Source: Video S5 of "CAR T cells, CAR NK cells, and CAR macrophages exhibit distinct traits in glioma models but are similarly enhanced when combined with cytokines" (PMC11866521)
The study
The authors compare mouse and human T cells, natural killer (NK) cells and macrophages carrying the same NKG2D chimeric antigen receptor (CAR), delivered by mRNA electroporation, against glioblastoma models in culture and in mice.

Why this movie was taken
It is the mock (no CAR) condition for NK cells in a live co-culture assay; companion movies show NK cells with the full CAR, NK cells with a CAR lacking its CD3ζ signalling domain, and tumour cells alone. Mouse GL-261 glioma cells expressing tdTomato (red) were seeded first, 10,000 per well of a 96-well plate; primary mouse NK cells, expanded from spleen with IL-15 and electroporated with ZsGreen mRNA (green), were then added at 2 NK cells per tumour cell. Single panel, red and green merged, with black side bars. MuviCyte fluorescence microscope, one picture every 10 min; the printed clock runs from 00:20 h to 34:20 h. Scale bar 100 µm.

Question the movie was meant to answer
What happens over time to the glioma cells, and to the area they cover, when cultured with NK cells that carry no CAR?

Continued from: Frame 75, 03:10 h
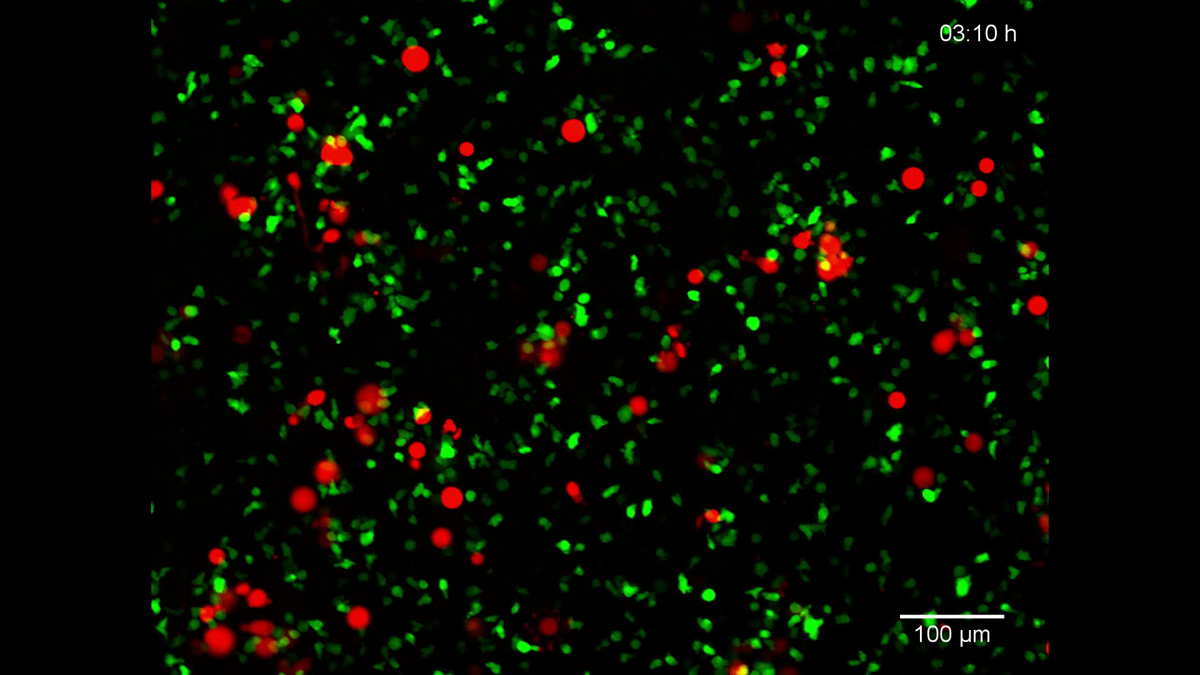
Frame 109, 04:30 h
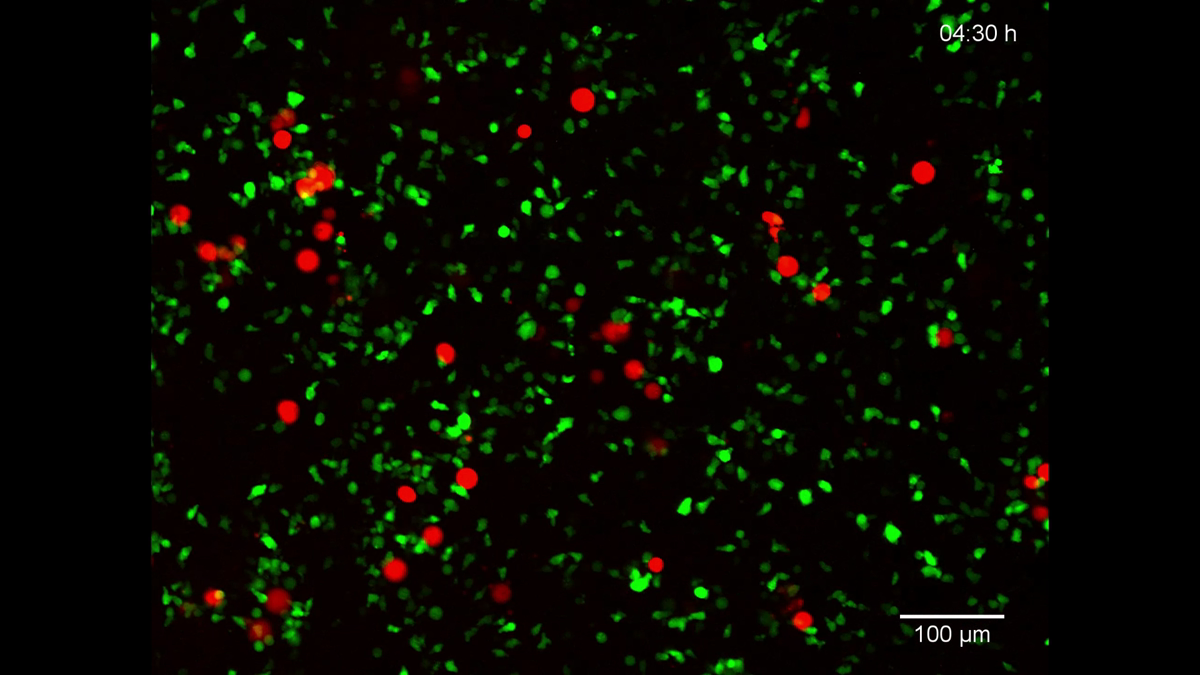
The glioma population keeps shrinking without reattaching: more than a third of the tdTomato bodies and almost half of the covered area are lost, most conspicuously from the lower-left group, which thins from about 03:30 h onward. Another large sphere near the top repeats the lysis-like pattern. It is bright through 04:20 h, and only a faint, still-wide disc lies near its last position at 04:30 h, fitting tdTomato leakage from a swollen, permeabilised cell. Single NK cells touch its edge at 04:10 and 04:20 h without covering it, so a late hit and delayed secondary necrosis both remain possible.

A faint tdTomato-channel haze also starts to rise evenly across the field, which would fit protein released into the medium by lysing cells, although a shift in imaging background could add to it. The companion tumour-alone well shows no such rise at these times.

The lobed cluster at upper right loosens into separate, mostly smooth spheres as NK overlap falls, whereas the upper-left cluster keeps its NK cells. The long-tailed cell has lost its tail by 03:40 h. Tiny beads later lie among nearby NK cells, so the tail may have fragmented or simply retracted.

NK cells remain abundant and irregularly shaped, consistent with continued motility. Several glioma spheres stay bright throughout, so loss is uneven.

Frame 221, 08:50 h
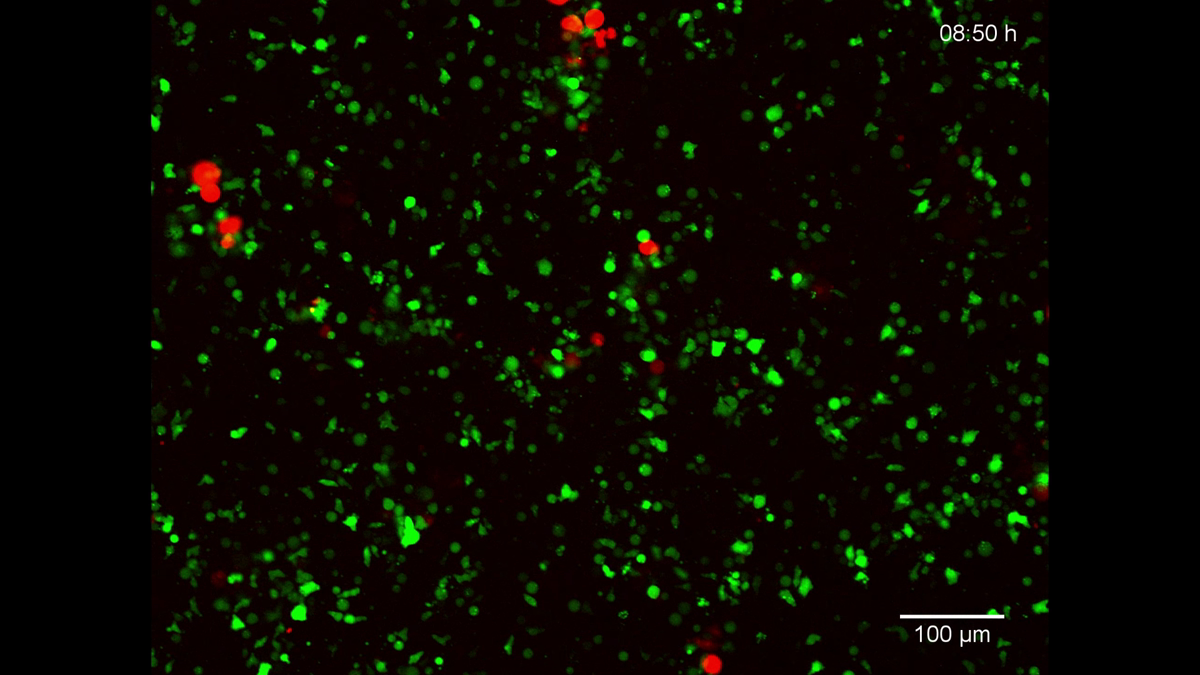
The glioma population is collapsing to a remnant: about half of the remaining tdTomato bodies and covered area go between 04:30 and 05:50 h, including the lower-left group of spheres, and later losses are slower. None respreads or divides, so recovery looks increasingly unlikely for these cells. One rounded cell on the right is bright at 07:20 h, clearly dimmer in nearly the same place by 07:30 h and still faint at 08:50 h, which fits tdTomato leaking through a failed membrane better than drift. A sphere at left that outlasted many neighbours stays bright through 08:30 h and is gone by 08:40 h, while small fragments from beside it remain with NK cells.

Drift is real, however: a bright glioma cluster enters at the top edge, so counts here understate or overstate death. Several survivors sit in NK-rich clumps, whereas many isolated spheres are lost; NK cells may tether bodies that would otherwise float away, and contact alone does not bring rapid lysis.

More NK cells are now smooth and round, with fine ZsGreen specks between them, which suggests loss of polarity and probably some NK death. Even so, nearly all still change position between successive pictures, so they have not yet settled into immobility.

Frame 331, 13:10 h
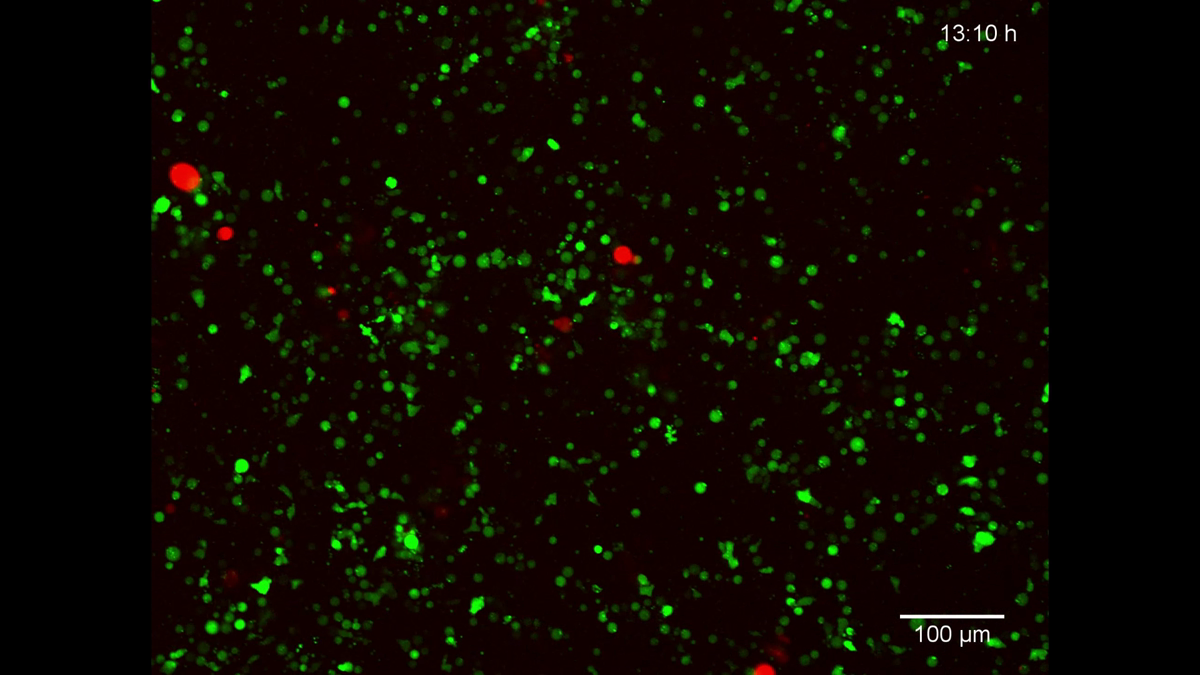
The glioma remnant is still wasting away, now slowly, leaving a few bright, rounded tdTomato bodies that neither respread nor divide. The large cluster at the top edge is gone by 09:30 h, despite NK cells beside it, so NK-rich clumps retain their bodies less reliably than I suggested; whether it lysed or drifted off is unclear.

Survival is uneven. The left pair loses its smaller member between 09:20 and 09:30 h; the larger one keeps its size, so the two did not merge. Another neighbour that comes to touch it is gone by 10:00 h. The large sphere stays bright through 13:10 h, with NK cells at its edge in several views, and the central body also stays bright. Their membranes probably still hold protein, so NK contact does not guarantee rapid lysis. One dim body below the central cell persists for hours, more like a partly emptied corpse than a cell bursting, while a neighbour is lost after 11:00 h. A small left body dims and then brightens, so focus can mimic leakage.

More NK cells are now round, with fewer elongated shapes, and a small fraction now stay in place from one picture to the next, which suggests waning motility and perhaps some death without proving either.

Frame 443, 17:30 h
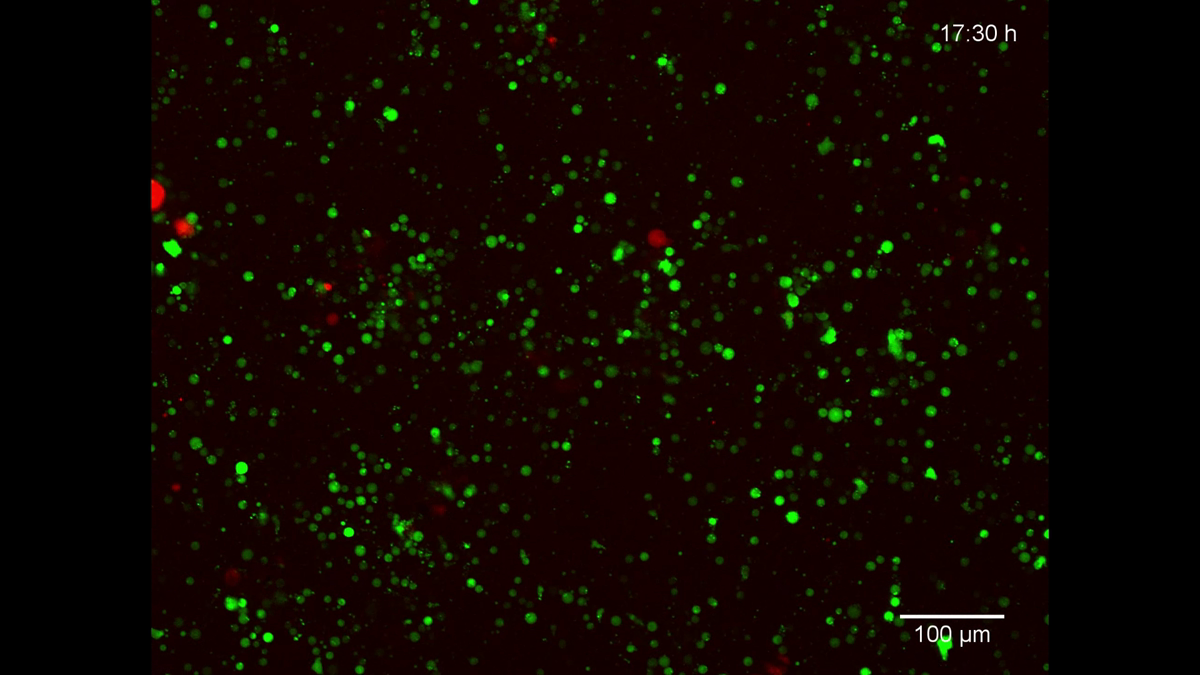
The NK population is shutting down its motility while the last glioma cells slowly fade. Most ZsGreen cells are now round, many speckled or patchy inside, with fine specks between them, and about 40% hold their place from one picture to the next by 17:30 h, compared with about 13% at 13:10 h. Loss of cell polarity, probably through apoptosis or dwindling cytokine support, would explain this better than a switch to resting on targets, because the rounding is widespread. A minority stay bright and irregular, including several beside the left glioma pair.

The central glioma body, bright for many hours, begins to dim at about 14:30 h and loses roughly half of its tdTomato signal by 17:30 h while staying round. Such a steady decline fits slow leakage, though focus may contribute. The dim corpse below it is almost gone by 16:00 h. The body at the bottom edge disappears between 14:30 and 15:20 h, leaving faint remnants, but could have drifted out.

The large left sphere stays bright while moving partly out of view, so its shrinking visible area is not death. Its smaller neighbour turns ragged by 16:40 h with NK cells nearby, which could be late damage or overlap. No glioma cell respreads or divides.

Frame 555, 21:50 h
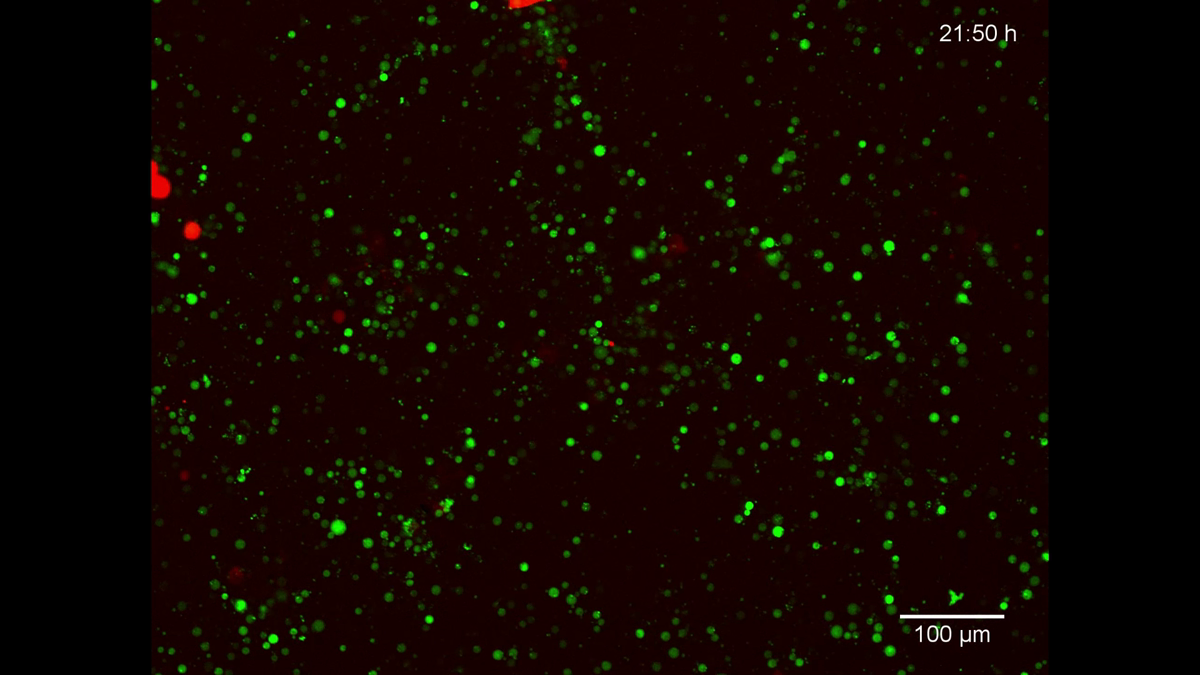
The central glioma cell, already half faded at 17:30 h, finally fails. It is still a round body then, with motile NK cells close by. By 17:40 h it has become a much dimmer, irregular patch with an NK cell against it, shifts a few tens of micrometres by 18:00 h, and then persists for hours as a faint ghost. A slow decline, a final drop within about 10 minutes and a lasting ghost fit progressive membrane failure better than drift. The NK cells gathered around it do not prove a late lytic hit, because the leakage began well before.

The left pair remains bright. Its smaller member is smooth and round in most views even with an NK cell still beside it, so its earlier raggedness was probably overlap or passing deformation rather than lasting damage. The larger one looks two-lobed at 21:50 h, but it is cut off by the edge, so a bleb, a second cell or division cannot be told apart. A bright glioma mass also appears at the top edge after 21:10 h, so viable tumour may persist just outside the view.

Most NK cells are round and many are dim, and about half now hold their place between pictures, while a few still change shape and cluster. Motility is low but not abolished.

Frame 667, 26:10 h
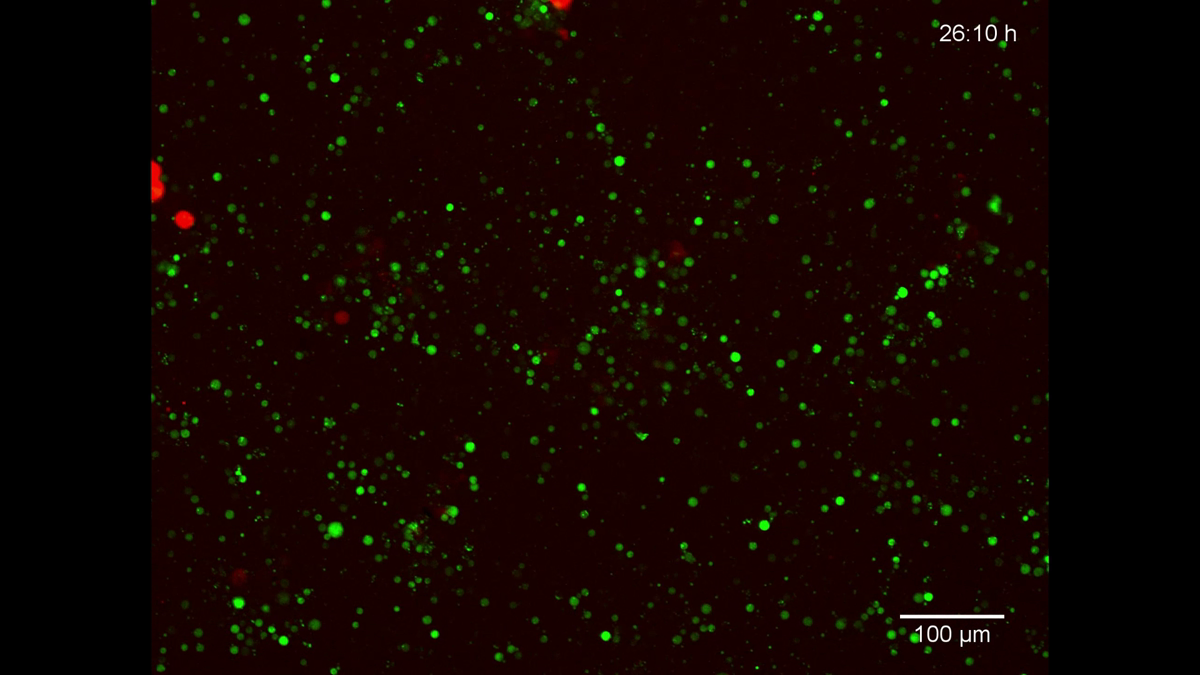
The co-culture has nearly stalled: the few surviving glioma cells neither grow nor lyse, and most NK cells have stopped moving. The smaller left glioma cell stays bright, smooth and round, so its membrane probably still holds tdTomato. Its larger, edge-cut neighbour also stays bright and lobed, without visible daughter separation, so the two-lobed outline gains no support as division. The faint ghosts elsewhere hold their places for four hours, as expected of settled corpses that have lost most of their soluble protein.

At the top edge, NK cells gather against the glioma mass while its visible part shifts and narrows after 23:20 h. That could be attack, but it fits movement out of view equally well, since what remains is bright.

Many round NK cells keep the same positions throughout and are probably dying or inactive. A minority are still active: irregular, bright cells change position, and a small cluster assembles on the right by 25:30 h, with no bright glioma target there. The NK cells' dimming may reflect ZsGreen decay after its transient mRNA is lost, as well as death.

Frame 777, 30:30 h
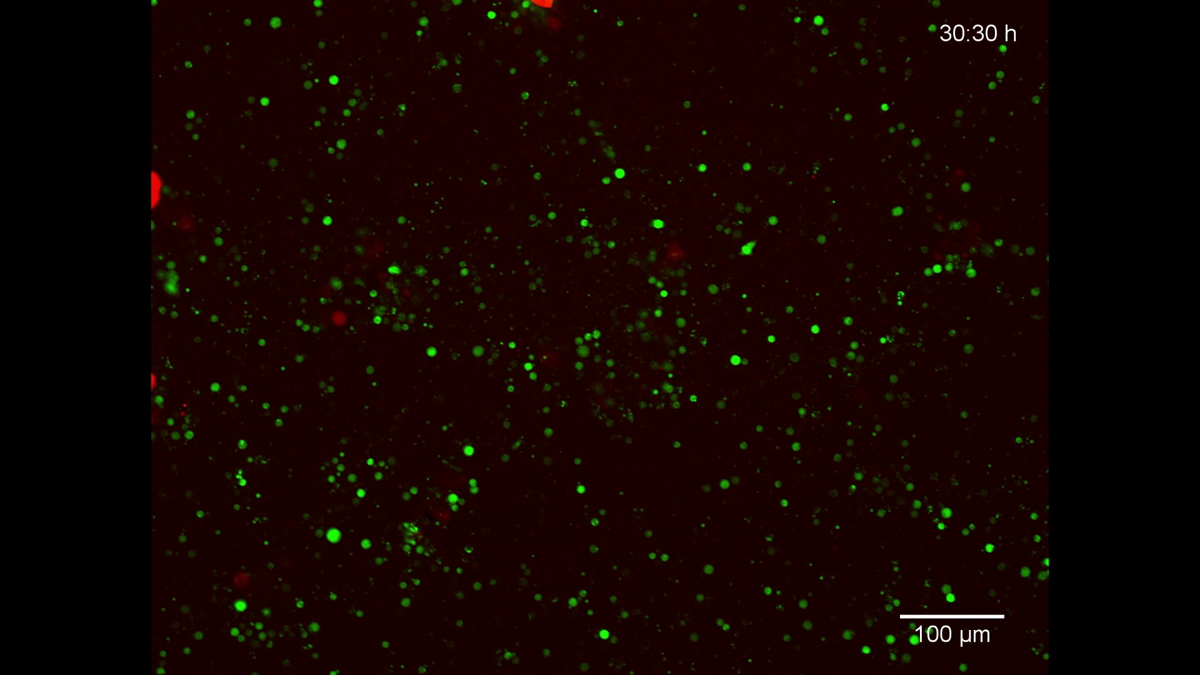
The smaller left glioma cell, one of the last intact survivors here, finally fails after a prolonged NK contact. One NK cell reaches it at about 27:20 h and stays on its edge, or moves over it, until about 28:50 h. Around 28:20 to 28:40 h the glioma cell elongates and dents beneath the contact, then becomes round again as the NK cell leaves. It keeps bright tdTomato through 30:00 h and is only a dim, blurred disc at nearly the same spot by 30:10 h. Loss within 10 minutes with a ghost left behind fits rupture of the plasma membrane. The contact, more than an hour earlier, makes a late NK hit plausible, but the delay also allows secondary necrosis already under way, and neither granule release nor death-receptor signalling is visible.

Its edge-cut neighbour stays bright and becomes one smooth outline, so the earlier lobes were probably blebs or overlap, not division. Another bright body appears lower on the left edge, evidence that some tumour persists outside the view.

NK cells continue to fade and thin out. On the right, a bright cell that had stayed in one place for hours breaks up by 29:50 h into a few ZsGreen beads that remain there, which fits apoptotic fragmentation rather than detachment. A few irregular cells still change position, so some motility remains.

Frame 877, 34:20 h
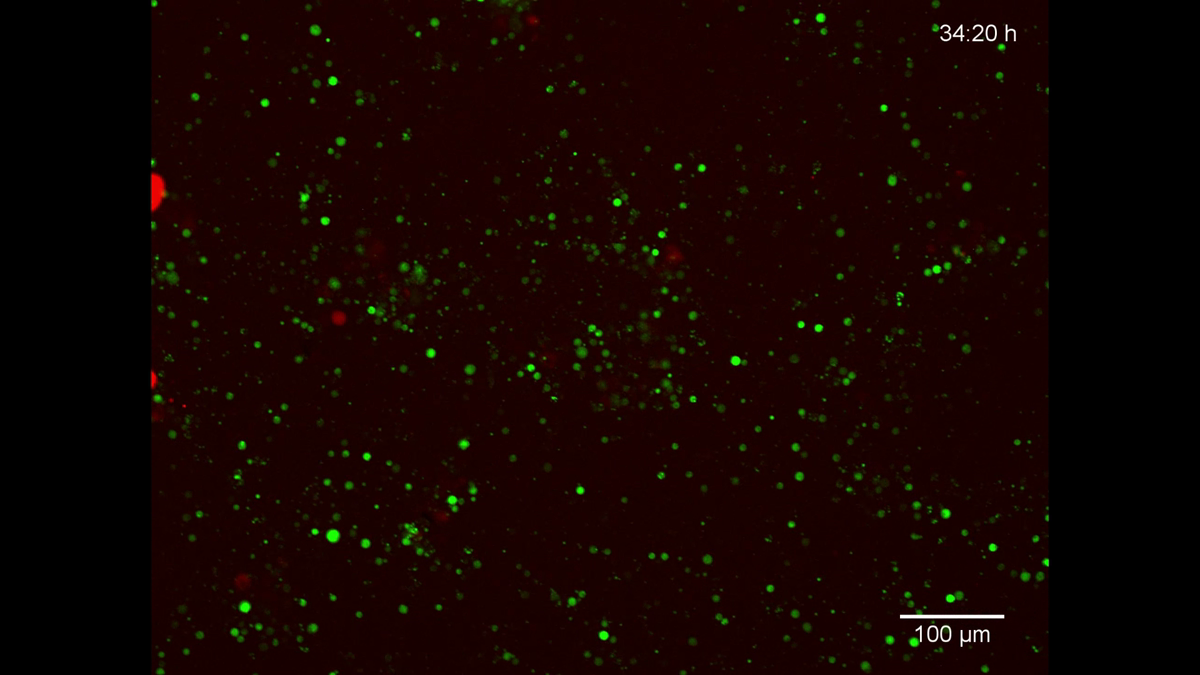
The tumour ends almost eliminated from this field: bright tdTomato survives only in two edge-cut bodies at the left, with no regrowth, and the covered area is about 2% of what it was at 00:20 h. The top-edge glioma mass is bright through 32:50 h and gone by 33:00 h, leaving a dim remnant beside clustered NK cells. Late lysis is possible, but the mass had been shifting at the border, so exit from view fits too. The left survivor that failed by 30:10 h fades almost completely, supporting death over defocus, while older ghosts stay put.

Remaining NK activity is waning: about 70% of the cells hold their place between pictures. A bright, irregular cell near the centre crawls roughly 120 µm in 30 minutes, slows, and at 31:40 to 32:00 h is ragged and ringed by small ZsGreen beads. It is then round and still, and is no longer there by 33:10 h. The beads suggest apoptotic blebbing of one motile NK cell, if it is the same cell throughout.

Nearly all the tumour loss came within six hours. In the companion tumour-alone well, glioma cells stay attached and their covered area more than doubles over the same 34 hours, so NK cells without a CAR are the likely cause, though their killing pathway is not shown.

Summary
Primary NK cells can kill without a CAR by weighing native activating ligands, including those for NKG2D, against MHC class I inhibition, then releasing perforin and granzymes or engaging death receptors at contacts. Here, spread tdTomato glioma cells at 00:20 h retracted and blebbed within minutes, and almost none remained spread by 01:30 h. Loose bodies then clumped, and many smoothed into spheres by 03:10 h. Most kept bright tdTomato at first, so lost adhesion preceded loss of membrane integrity. Bodies disappeared from about 02:20 h: more than half were gone by 04:30 h and about four fifths by 05:50 h. Some dimmed in place and left ghosts, fitting membrane rupture, and a faint tdTomato-channel haze rose across the field from about 03:00 h, fitting protein release; others may have drifted away. A few stayed bright for many hours: the central one faded from 14:30 h and failed by 17:40 h, and a left one failed at about 30:10 h, more than an hour after a long NK contact. None visibly respread or divided. ZsGreen NK cells were irregular and motile early, mostly round by 17:30 h, and fewer, dimmer and largely immobile by 34:20 h, probably through death and reporter decay.

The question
Cultured with CAR-free NK cells, the glioma cells lost nearly all their covered area and did not grow back. Contraction and detachment took about a quarter of the area by 01:30 h. Loss of tdTomato bodies then took most of the rest: about half the starting area remained at 02:40 h, about a tenth at 05:50 h and 2% at 34:20 h. The companion tumour-alone well points the other way: its cells stayed attached and their covered area more than doubled, so light or culture stress does not explain the loss and NK cells are the likely cause. The companion wells with full or signalling-deficient CAR NK cells collapsed over a similar time course, so in these fields the CAR brought no obvious gain. Single fields, different numbers of visible NK cells and drift limit that comparison, and overlap with NK cells does not prove which contacts killed.

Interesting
1. Glioma cells detached within about an hour, before most lost tdTomato. Caspase-driven contraction followed by secondary necrosis, as in cells where caspase-3 cleaves DFNA5 (PMC5216131), could explain this. The sequence is clear; the mechanism is uncertain. In human NK cells attacking adherent targets, granule killing followed one sustained contact while Fas ligand acted slowly through brief ones (PMC5216932). Caspase-8 and granzyme B reporters, perforin-deficient NK cells and Fas ligand blockade would separate them.

2. A few rounded glioma cells kept tdTomato for 14 to 34 h, sometimes with NK cells alongside. They could resist lysis, through low activating ligand, high MHC class I or granzyme inhibition, or be apoptotic but unruptured. Here I am confident that they persisted, not that they were viable; in the CAR companion, though, rounded survivors spread again from about 19 to 22 h, so persistence can mean survival. Retrieving and replating them, with ligand staining, would distinguish these.

3. NK cells rounded, stopped and dwindled after most targets had gone: the share holding still between pictures rose from about 5% at 08:50 h to about 70% at the end, and at least one broke into beads in place. Cytokine withdrawal, electroporation stress or activation-induced death could cause this. Viability dyes, NK-alone wells with or without IL-15, and a stable label to separate death from ZsGreen decay would help.

